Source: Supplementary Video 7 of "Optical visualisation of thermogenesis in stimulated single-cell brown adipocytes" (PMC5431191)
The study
The authors test a temperature-sensitive fluorescent dye, ERthermAC, which sits in the endoplasmic reticulum (ER), as a way to follow heat production in single cultured brown adipocytes, and check whether other cell changes could affect its signal.

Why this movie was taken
It belongs to the control for pH. A mouse WT-1 brown adipocyte, differentiated in culture from immortalised brown preadipocytes, is stimulated with isoproterenol (ISO), a beta-adrenergic agonist. Left, green: almost certainly ER-pHluorin, a super ecliptic pHluorin targeted to the ER by a KDEL signal (488 nm excitation, emission 500-530 nm); this type of sensor is brighter at higher pH. Right, grey: transmitted-light view of the same field. Panels are unlabelled. Confocal, 60x objective; 301 frames. The frame interval, moment of ISO addition and scale bar length are not stated for this movie; other ISO recordings in the study lasted 120 min, with ISO added after 5 min.

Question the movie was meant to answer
Does the ER pH signal change in an ISO-stimulated cell, and if so how and when, and does the cell's appearance change over the same period?

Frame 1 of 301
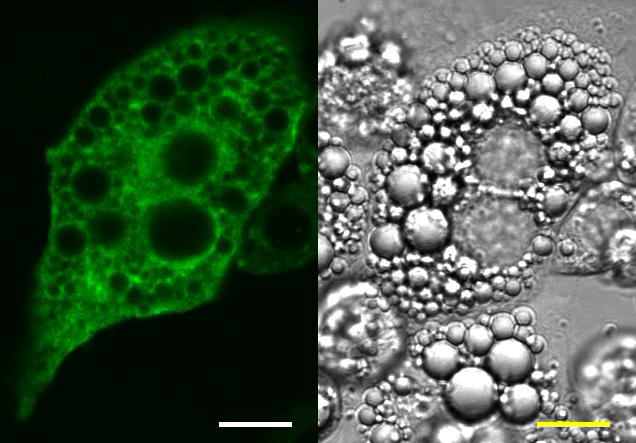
This brown adipocyte is a heat-producing cell packed with many separate lipid droplets, the multilocular form typical of brown fat. Its droplets are refractile spheres in transmitted light and match most of the round voids in the ER signal. The two largest voids instead match smooth, grainy, non-refractile discs, so they are nuclei and the cell appears binucleate. ER-pHluorin fills the reticulum threading between droplets, brightens around the nuclei and extends into a tapering process, where few large droplets lie. A neighbour shows much weaker signal, probably from lower sensor expression.

In brown adipocytes generally, isoproterenol activates beta-adrenergic receptors, raising cAMP and activating PKA. Lipases then release fatty acids from the droplets, which both fuel mitochondria and activate UCP1, so that respiration dissipates the proton gradient as heat. The ER normally sits near neutral pH and has no such steep gradient. The experiment asks whether stimulation shifts ER pH, which could confound the ERthermAC temperature signal; acidification would dim this sensor.

The cell is probably still unstimulated here, though the time of ISO addition is not given. It looks intact: its ER is continuous, its sensor is excluded from nuclei and droplets, and its lipid stores are full. This brightness is a baseline, not an absolute pH.

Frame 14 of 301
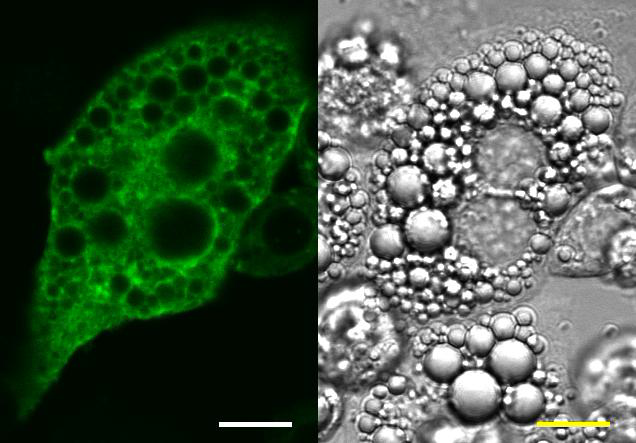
The brightly labelled adipocyte is holding steady. Its ER-pHluorin signal shows no clear cell-wide rise or fall, so there is no sign of a shift in ER pH so far. Small bright patches of ER between the droplets change shape and intensity from frame to frame, as expected for a living reticulum that constantly rearranges and slides through the focal plane. A pH change shared by the connected ER lumen would more likely alter the whole network together.

Its lipid stores also look untouched: the large droplets keep their size and neighbours, small ones only jostle, and both nuclei keep their outlines. Surrounding cells are a little more active, with small round bodies shifting at the rim of the rounded neighbour and the border of the adjoining cell changing shape.

If this recording also ran for 120 min, this interval would be about the first 5 min, so it is probably mostly pre-ISO baseline. The stability therefore says little yet about the response to ISO.

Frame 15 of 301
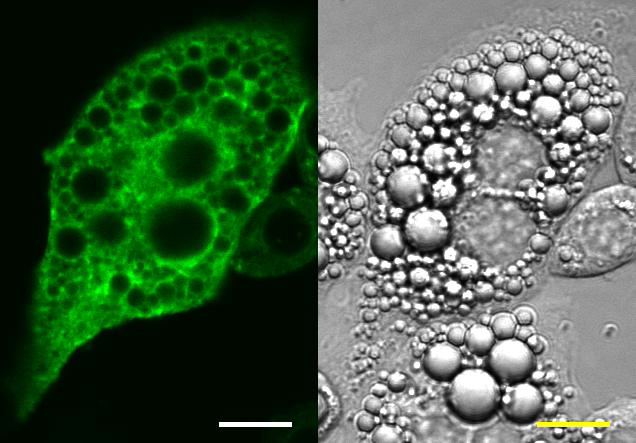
The loosely attached cells around the adipocyte are swept away within a single frame interval. The grainy rounded cell beside its upper edge, the one over its tapering process and the clump on the adjoining neighbour all vanish together, while spread, lipid-filled cells stay put. Simultaneous loss at separate sites points to fluid flow, probably the addition of ISO. At the 20 s interval shown on the clock of a companion recording, this frame falls at 4 min 40 s, and that recording is jolted at the same frame.

The earlier note's "more active" rounded neighbour was therefore probably a poorly attached, perhaps dying cell jostling passively. Its removal uncovers small lipid droplets along the process.

The adipocyte's ER-pHluorin brightens abruptly by about 28%, almost evenly across the cell, and the dim neighbour brightens by a similar fraction. The droplets, nuclei and outline keep their size, and the nuclear and droplet voids stay as dark relative to the ER as before, so a focus shift alone explains this poorly. A cause shared by both cells, such as a brief pH or temperature effect of the added solution on the sensor, is more likely than receptor signalling acting within one frame. Lipolysis would not yet visibly shrink droplets.

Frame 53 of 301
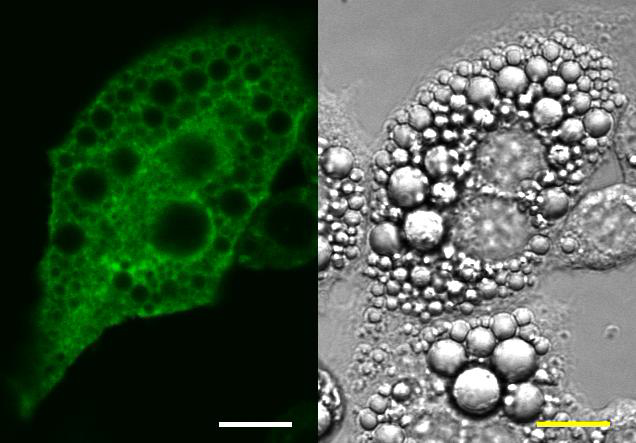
The adipocyte's ER-pHluorin signal loses its brief surge. It is back at its pre-addition level within about eight frames and about 7% below it by frame 31, then climbs almost back to it by about frame 45 before a second decline begins. The dimmer neighbour's surge also fades over the first few frames, so this first drop is the end of a shared disturbance rather than acidification by one cell. The slower decline starting at the end is a better candidate for mild acidification of the ER lumen, perhaps from protons released by lipolysis, but it is still small. The steady signal before the wash argues against bleaching as the main cause. The optical section also shifts within the cell: the upper nucleus shows a smaller, blurrier section, and one large droplet's void disappears while another sharpens, yet both droplets persist in transmitted light.

The large droplets show no clear shrinkage, so any lipolysis has not visibly emptied them. The droplet beside the lower nucleus has turned mottled, possibly because small droplets or mitochondria lie over it. The continuous ER and intact outline suggest a cell that is still healthy.

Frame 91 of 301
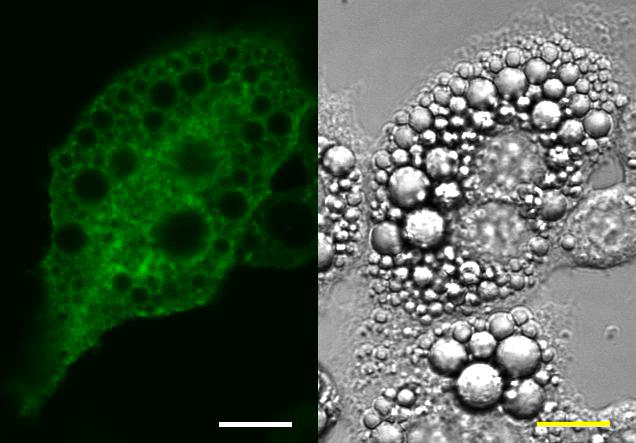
The adipocyte's ER-pHluorin now makes its main decline. It falls from about 6% to about 19% below the pre-addition level by about frame 75, throughout the cell, then holds flat to the end of the interval. Under the acidification reading, ER pH would be settling near a new balance between proton supply and leak. Acidification during lipolysis is plausible, but the movie reports neither lipolysis nor calibrated pH. The dim neighbour falls by a similar fraction, so a shared drift could contribute, and steady bleaching would not stop at a plateau. The upper nuclear void blurs into its surroundings, so the section through the cell also changes, and local differences, such as brighter clumps below the lower nucleus, should not be read as pH.

The adipocyte's large droplets keep their size and position, while small ones between them shuffle. In the adjoining lipid-laden cell, the central droplet of the cluster looks modestly smaller and its neighbours shift around it. That could be early lipolysis, though a focus change could mimic it.

The thin cell margin above the adipocyte becomes more granular, and the gap beside its right-hand neighbour becomes smaller and rounder, suggesting active edges. The adipocyte remains intact, without blebbing or ER fragmentation.

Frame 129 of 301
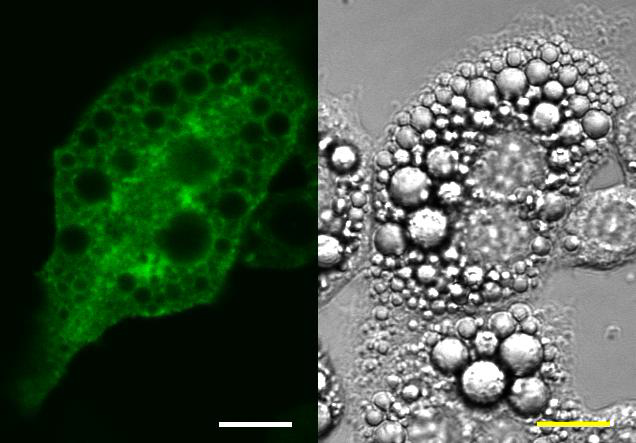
The adipocyte's ER-pHluorin turns from its low plateau and recovers modestly, from about 19% to about 8% below the pre-addition level. The rise reaches the peripheral ER and process as well as the patches around and between the nuclei and below the lower one, where it is strongest. A gain across the cell fits partial recovery of ER pH, while the uneven patches suggest that ER is also gathering into sheets or moving through the optical section. The dim neighbour does not recover, so the cause lies in this cell. Rising signal argues against steady bleaching or progressive acidification.

The left-hand neighbour changes more strongly. Its largest droplet turns from an evenly shaded sphere to a bright core in a dark surround, over a few frames near the end, and its lower edge redraws. Its droplets are probably rising relative to the focal plane as the cell thickens or contracts.

The adjoining cell's central droplet changes from a smooth sphere to a smaller, puckered one while its large neighbours hold their size. Lipolysis, lipid transfer, tilt or a local focus change could each do this.

The adipocyte's own large droplets persist. Its left margin draws slightly inward with its droplets, leaving pointed corners, probably at adhesions resisting mild contraction.

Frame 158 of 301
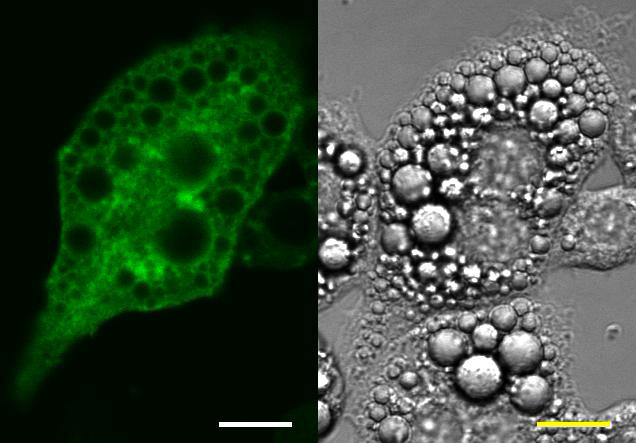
The adipocyte's ER-pHluorin continues its slow recovery, reaching about 5% below the pre-addition level, with slight gains in the peripheral ER and process as well as around the nuclei. This could be further recovery of ER pH as the cell exports or buffers protons. However, the upper nucleus also shows a larger, sharper void, so a change in the section through the cell could produce so small a gain. Either way, progressive acidification is not supported, and bleaching alone would not brighten the signal.

The left-hand neighbour completes its change early in the interval and holds it: its droplets stay bright-cored in dark surrounds while those of the adipocyte keep their even shading.

The adjoining cell's central droplet becomes larger, rounder and smoother again, first seen early in the interval. Its shrunken, puckered look was therefore probably at least partly focus or tilt rather than lipolysis, although lipid regain is possible.

The adipocyte's own large droplets persist. Its left margin keeps drawing inward, and the lower pointed corner gradually smooths out while the upper one remains, probably because a weak adhesion let go under tension. The nuclei and ER remain intact, so this looks like shape adjustment, not injury.

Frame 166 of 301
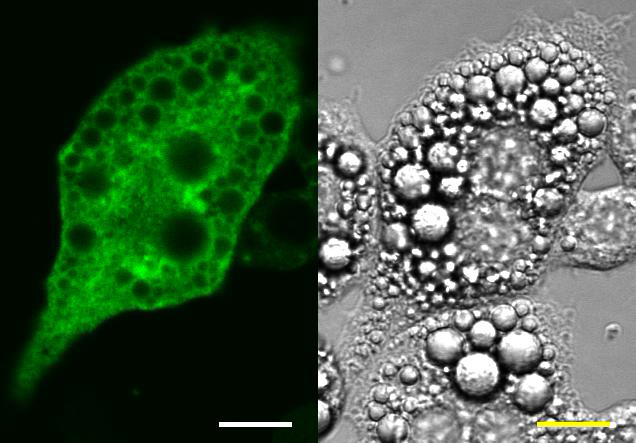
The adipocyte's ER-pHluorin is nearly steady for most of this interval, then surges over the last two frames, by about 10% and then to about a third above its level at frame 164. The rise is almost synchronous around the nuclei, between the peripheral droplets and along the process. The nuclear voids stay open and become more distinct against the brighter ER, so the sensor itself probably brightens, as ER alkalinisation would cause. In other isoproterenol-stimulated WT-1 brown adipocytes, ER pH also rises as activation begins, together with Ca2+ release from the ER (PMC5518710).

The dim neighbour shows no matching rise and no cells are swept away, so this is a change in one cell rather than a second addition or a shift of the whole field. The neighbour's steadiness does not weaken a pH reading, because each cell can respond at its own time.

The adipocyte's shape begins to change too: the void of the large left-hand droplet becomes smaller and hazier, the one above it nearly disappears, and droplet contrast shifts in transmitted light. More ER may therefore be entering the section locally and adding to the gain. The large droplets and both nuclei persist, with no sign of sudden lipid loss or injury.

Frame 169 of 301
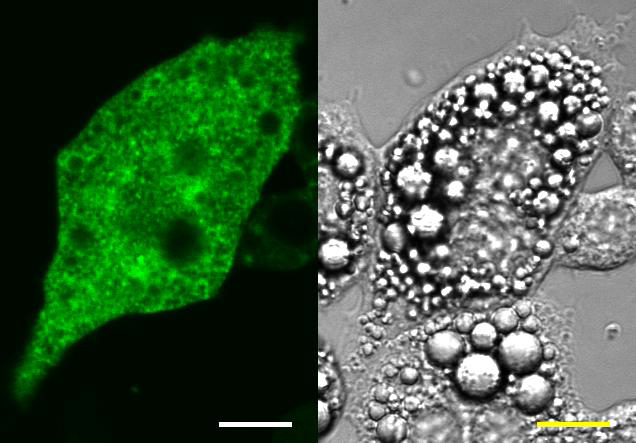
The labelled adipocyte reaches its brightest ER-pHluorin signal and then abruptly reorganises. The signal climbs to about 1.5 times the pre-addition level at frames 167-168, with the nuclear voids still dark and open, and has just begun to fall at 169. That order, brightening first and loss of nuclear voids afterwards, supports ER alkalinisation, although extra ER filling the section over the fading droplet voids probably adds to it. In other WT-1 brown adipocytes isoproterenol raises ER pH before heat production, and the ER then fragments (PMC5518710).

The cell's droplets turn dark-rimmed and bright-centred in transmitted light, their voids fade, and the upper nuclear void nearly vanishes at the last frame while the lower one persists. The droplets and nuclei are probably rising relative to the optical section as the cell contracts or thickens, since its ER-filled body draws in along the upper margin. The neighbours' droplets, and the nuclear void of the dim neighbour, barely change, so this is not a shift of the whole field.

The ER starts to turn from threads around droplets into a finely granular texture. This could be ER fragmentation, although sectioning basal ER would also look granular. The cell retains its sensor, so there is no sign of gross leakage or rupture, and lost voids do not mean lipolysis.

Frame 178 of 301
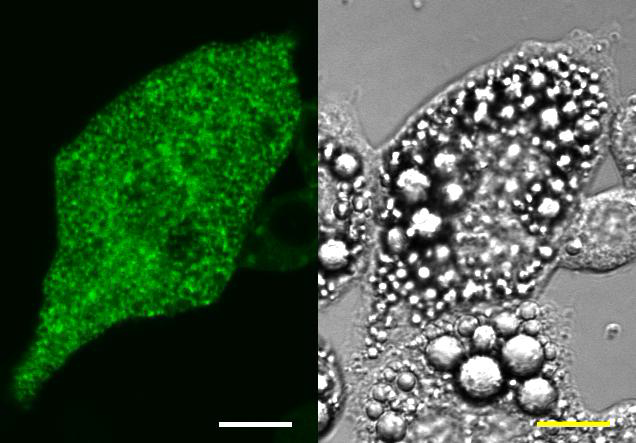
The adipocyte keeps reorganising in depth, fastest in the first few frames and then more slowly. Its last droplet voids fade from the optical section, and the lower nuclear void shrinks to a faint patch, although the large droplets persist in transmitted light as bright cores in dark surrounds. Its ER-filled body draws in slightly along the upper margin, leaving a wider clear rim, while the lower right edge bulges slightly toward the right-hand neighbour. Its projected area changes by only a few per cent, so contraction with thickening fits better than simple swelling. The dim neighbour's nuclear void and the adjoining cell's smooth droplets barely change, which supports a change in this cell rather than in focus.

The ER-pHluorin signal loses its bright perinuclear patches and breaks into separate speckles throughout the cell and process. This strengthens the case for ER fragmentation, which is known in isoproterenol-activated WT-1 cells (PMC5518710), though basal ER remains an alternative. The signal falls by about 15% from its peak but stays well above the pre-addition level. That could be a partial return of ER pH, but altered ER geometry could also explain it. Sensor retention argues against gross ER rupture, while the persistent droplets give no sign of sudden lipid loss.

The same dark-rimmed droplet change accompanies mitochondrial depolarisation and ERthermAC dimming in companion isoproterenol recordings, so it probably belongs to thermogenic activation rather than to a cell that is simply failing.

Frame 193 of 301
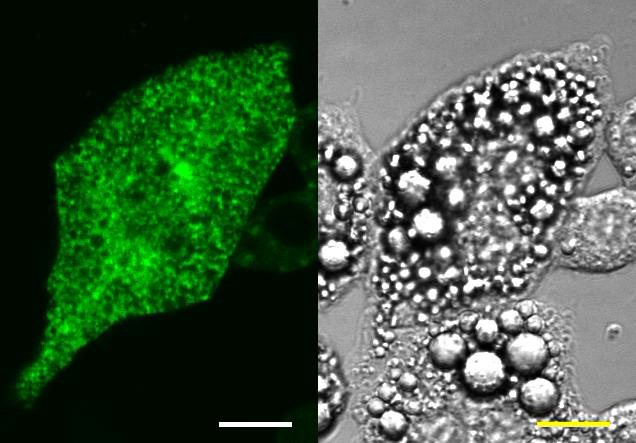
The adipocyte contracts again, in a quick step about frames 181-185 rather than gradually. Its ER-filled area shrinks by nearly a tenth as its upper, right-hand and left-hand edges draw in, and the clear rim along the upper margin narrows and turns beaded. It then holds its new shape. This is contraction rather than recovery: the nuclear voids fade further, and its droplets stay bright-cored in dark surrounds. Cortical tension or release of weak adhesions could drive it.

The ER regathers into a bright patch between the nuclei during the same step, and the patch then persists. Elsewhere it becomes coarser, with small round voids toward the process that could be droplets re-entering the section or dilated ER. ER-pHluorin rises by about 6% over these frames and then levels off. Because the rise is uneven and coincides with the contraction, it points to ER rearrangement or packing more than to a lumen-wide pH rise.

The retained ER-pHluorin still argues against gross ER leakage. The adipocyte's large droplets persist, while the adjoining cell's droplets shift slightly without clear lipid loss.

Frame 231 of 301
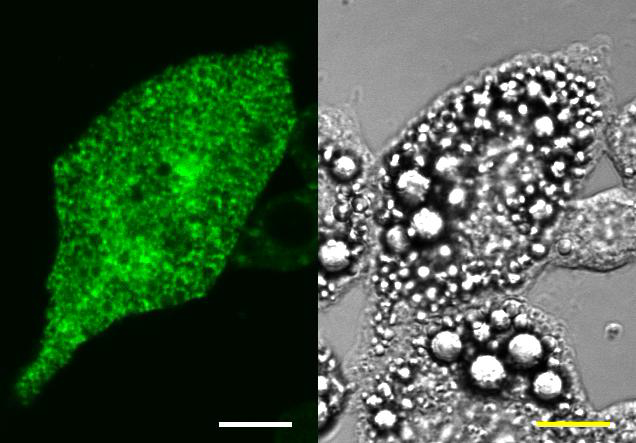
The adjoining lipid-laden cell now goes through much the same change as the labelled adipocyte did earlier, and as the left-hand neighbour did before that, so its droplets probably rise relative to the focal plane as it thickens. Over about the first half of the interval, its smooth grey droplets become bright-cored and dark-rimmed, then hold that look. It changes over tens of frames, more slowly than the labelled adipocyte. The labelled adipocyte's and left-hand neighbour's droplets change little, so a whole-field focus shift is unlikely.

A third cell changing at its own time argues against one cell failing on its own and favours a shared trigger. In a companion isoproterenol recording, cells likewise lose ERthermAC signal one after another over more than an hour, so staggered thermogenic activation is the likeliest reading, though imaging stress is not excluded. The droplets' smaller apparent size is not reliable evidence of lipolysis, because their optics changed.

The labelled adipocyte keeps its new shape. Its ER-pHluorin shows no clear cell-wide trend, giving no sign of a further ER pH shift; the patch between the nuclei broadens and a few small voids sharpen, probably from ER rearrangement or droplets re-entering the section. The right-hand dim neighbour draws into a more tapered shape toward the adipocyte, and its weak ER signal looks more speckled.

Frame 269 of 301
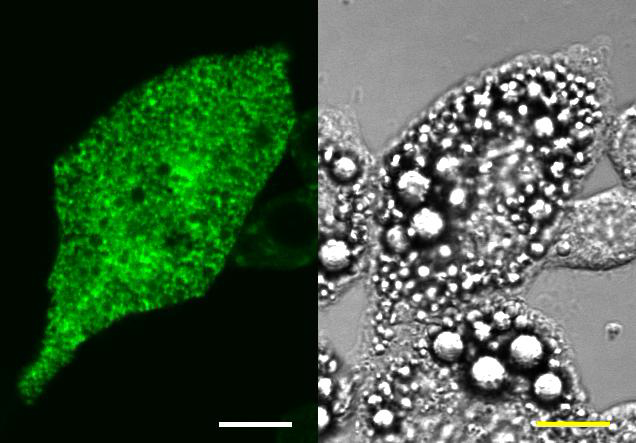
The labelled adipocyte has settled into a quiet, nearly fixed state. Its large droplets and most of its small ones hold almost the same positions throughout, whereas small droplets shuffled over similar intervals earlier in the movie. Motor-driven transport has probably slowed, perhaps because ATP is low or the cytoplasm is crowded, though droplets packed tightly in a thickened cell would also move little.

ER-pHluorin shows no clear cell-wide trend, so there is no sign of a new ER pH shift. The ER stays speckled, with the patch between the nuclei still present. A small void beside it darkens, fitting a droplet or dilated compartment entering the section. The retained sensor argues against gross ER leakage, but a still, intact cell is not necessarily a healthy one.

The adjoining cell's large droplets stay bright-cored without visible lipid loss, so its change also persists. The neighbours make only slight edge adjustments.

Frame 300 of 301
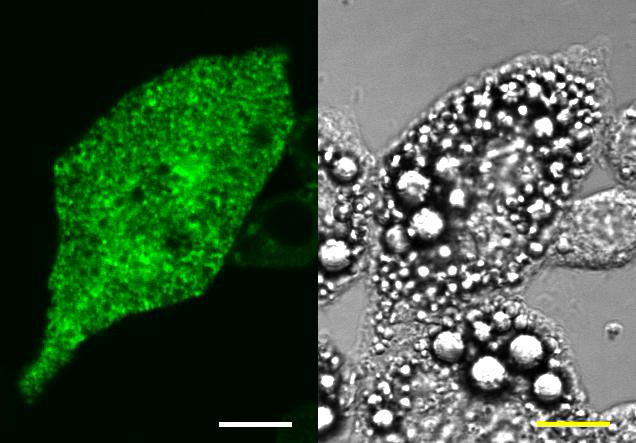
The labelled adipocyte stays in its quiet, thickened state to the end. Its large droplets and most small ones hold their places, so transport still looks slow and there is no visible lipid loss. ER-pHluorin shows no clear cell-wide trend and stays about 40% above the pre-addition level, which gives no sign of a late shift in ER pH and argues against strong bleaching. The ER remains speckled, and the patch between the nuclei persists. The small void beside that patch turns hazier while the one over the lower nucleus becomes slightly clearer, so structures are probably just shifting in depth. The adjoining cell's droplets stay bright-cored, and the right-hand neighbour only adjusts its tip and texture.

Neither cell reverses its change, so this is a lasting new state, though the movie cannot say whether it is stable or slowly failing. Across the recording, ER-pHluorin shows a modest dip and then an abrupt rise. The rise is the stronger candidate for a pH response, because it began while the nuclear voids were still open, but remodelling probably inflated it and sets the level at which it now rests. Without an unstimulated control neither phase can be firmly assigned to ISO.

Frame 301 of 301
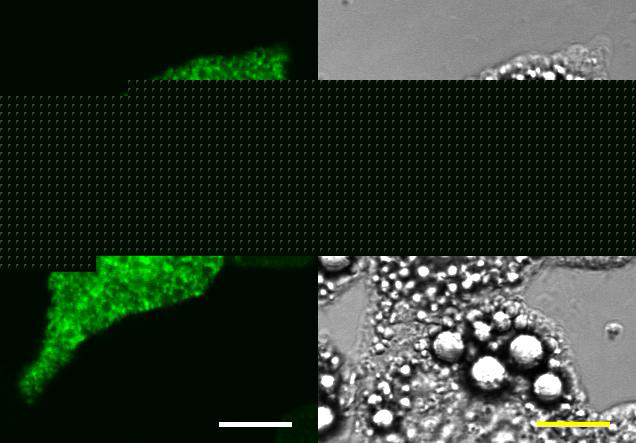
The adipocyte shows no biological change in this last step wherever new information exists. A corrupted band hides its middle, including both nuclei, the ER patch between them and its largest droplets. This loss cuts across the cells, the empty medium and both panels alike, so it is a damaged video frame, not loss of sensor or cell rupture.

Below the band the picture is an exact repeat of the preceding frame, so the process, the small droplets there and the adjoining cell's bright-cored droplets cannot be judged for this step. Only the strip above the band is new. There the adipocyte keeps its upper margin, and its ER-pHluorin and speckled ER match the preceding frame, giving no sign of a pH shift or further ER fragmentation.

The visible part therefore fits the lasting, quiet state already described. The final reading of the nuclei, perinuclear ER and large droplets has to rest on the preceding frame.

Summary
Brown adipocytes store fat in many droplets. In brown fat generally, isoproterenol acts through cAMP and PKA to release fatty acids that fuel and activate UCP1, producing heat. Times here assume 20 s per frame, the clock of a companion recording that is jolted at the same frame; the interval is not stated for this movie.

The labelled, binucleate adipocyte began with full droplets and a continuous ER. At frame 15 (about 5 min) loose cells washed away, probably marking ISO addition, and ER-pHluorin jumped about 28% in both labelled cells, then lost this within about eight frames. It declined mainly between frames 50 and 75 (16–25 min), to about 19% below baseline, held to 91 (30 min) and recovered to about 5% below by 158 (52 min). The left margin drew inward.

From frame 165 (55 min) the signal surged to 1.5 times baseline by 168. The adipocyte then reorganised: droplet and nuclear voids left the optical section, the ER became speckled and droplets turned bright-cored, probably through contraction and thickening. The signal fell about 15% by 178 (59 min). A second contraction followed at 181–185. The left-hand neighbour's droplets had changed similarly by about frame 137 (45 min), and the adjoining cell's followed by about 218 (72 min). These states persisted to frame 300, without clear lipid loss.

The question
Yes, the ER-pHluorin signal changes, in two opposite phases: a slow dip (lowest at frames 75–91) with partial recovery, then an abrupt rise (165–168) that partly relaxes and stays about 40% above baseline. The study's supplement assigns the lowest ER pH of stimulated cells to lipolysis and the highest to uncoupling, which fits this order, although this movie reports neither process. The brief jump at frame 15 is shared by both cells, so it is probably an effect of the addition.

The cell's appearance changes with the rise. The rise began while the nuclear voids were still open, which favours alkalinisation, but extra ER entering the section probably inflated it, so its size cannot be read as pH. A shift in the section also contributes to the dip, when the dim neighbour faded too. Bleaching is small, since the late signal does not decay. The signal is uncalibrated, and without an unstimulated control neither phase can be firmly assigned to ISO. Frame 301 is corrupted.

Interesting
The ER brightened almost synchronously across the cell about a minute before the nuclear voids filled in. In other isoproterenol-stimulated WT-1 cells, ER pH rises as Ca2+ leaves the ER and mitochondria prepare for thermogenesis (PMC5518710). I am fairly confident that part of the rise is pH. A pH-insensitive ER protein in the same cell, with a Ca2+ reporter, would separate pH from geometry.

The ER turned from threads into lasting speckles while retaining its sensor. ER fragmentation is reported during activation of these cells (PMC5518710), but a section through basal ER could look alike; my confidence is moderate. FRAP of a luminal ER protein and super-resolution would test continuity.

Three cells underwent the same droplet change at different times, and droplet movement in the labelled and adjoining cells nearly stopped afterward while the unchanged right-hand neighbour stayed mobile. In companion recordings this change accompanies mitochondrial depolarisation and ERthermAC dimming, so each cell probably activates at its own threshold, and low ATP may then slow transport. The link to activation is likely; the ATP part is a guess. ATP and membrane-potential reporters, ISO-free and low-light controls, and UCP1 or lipase loss would test it.

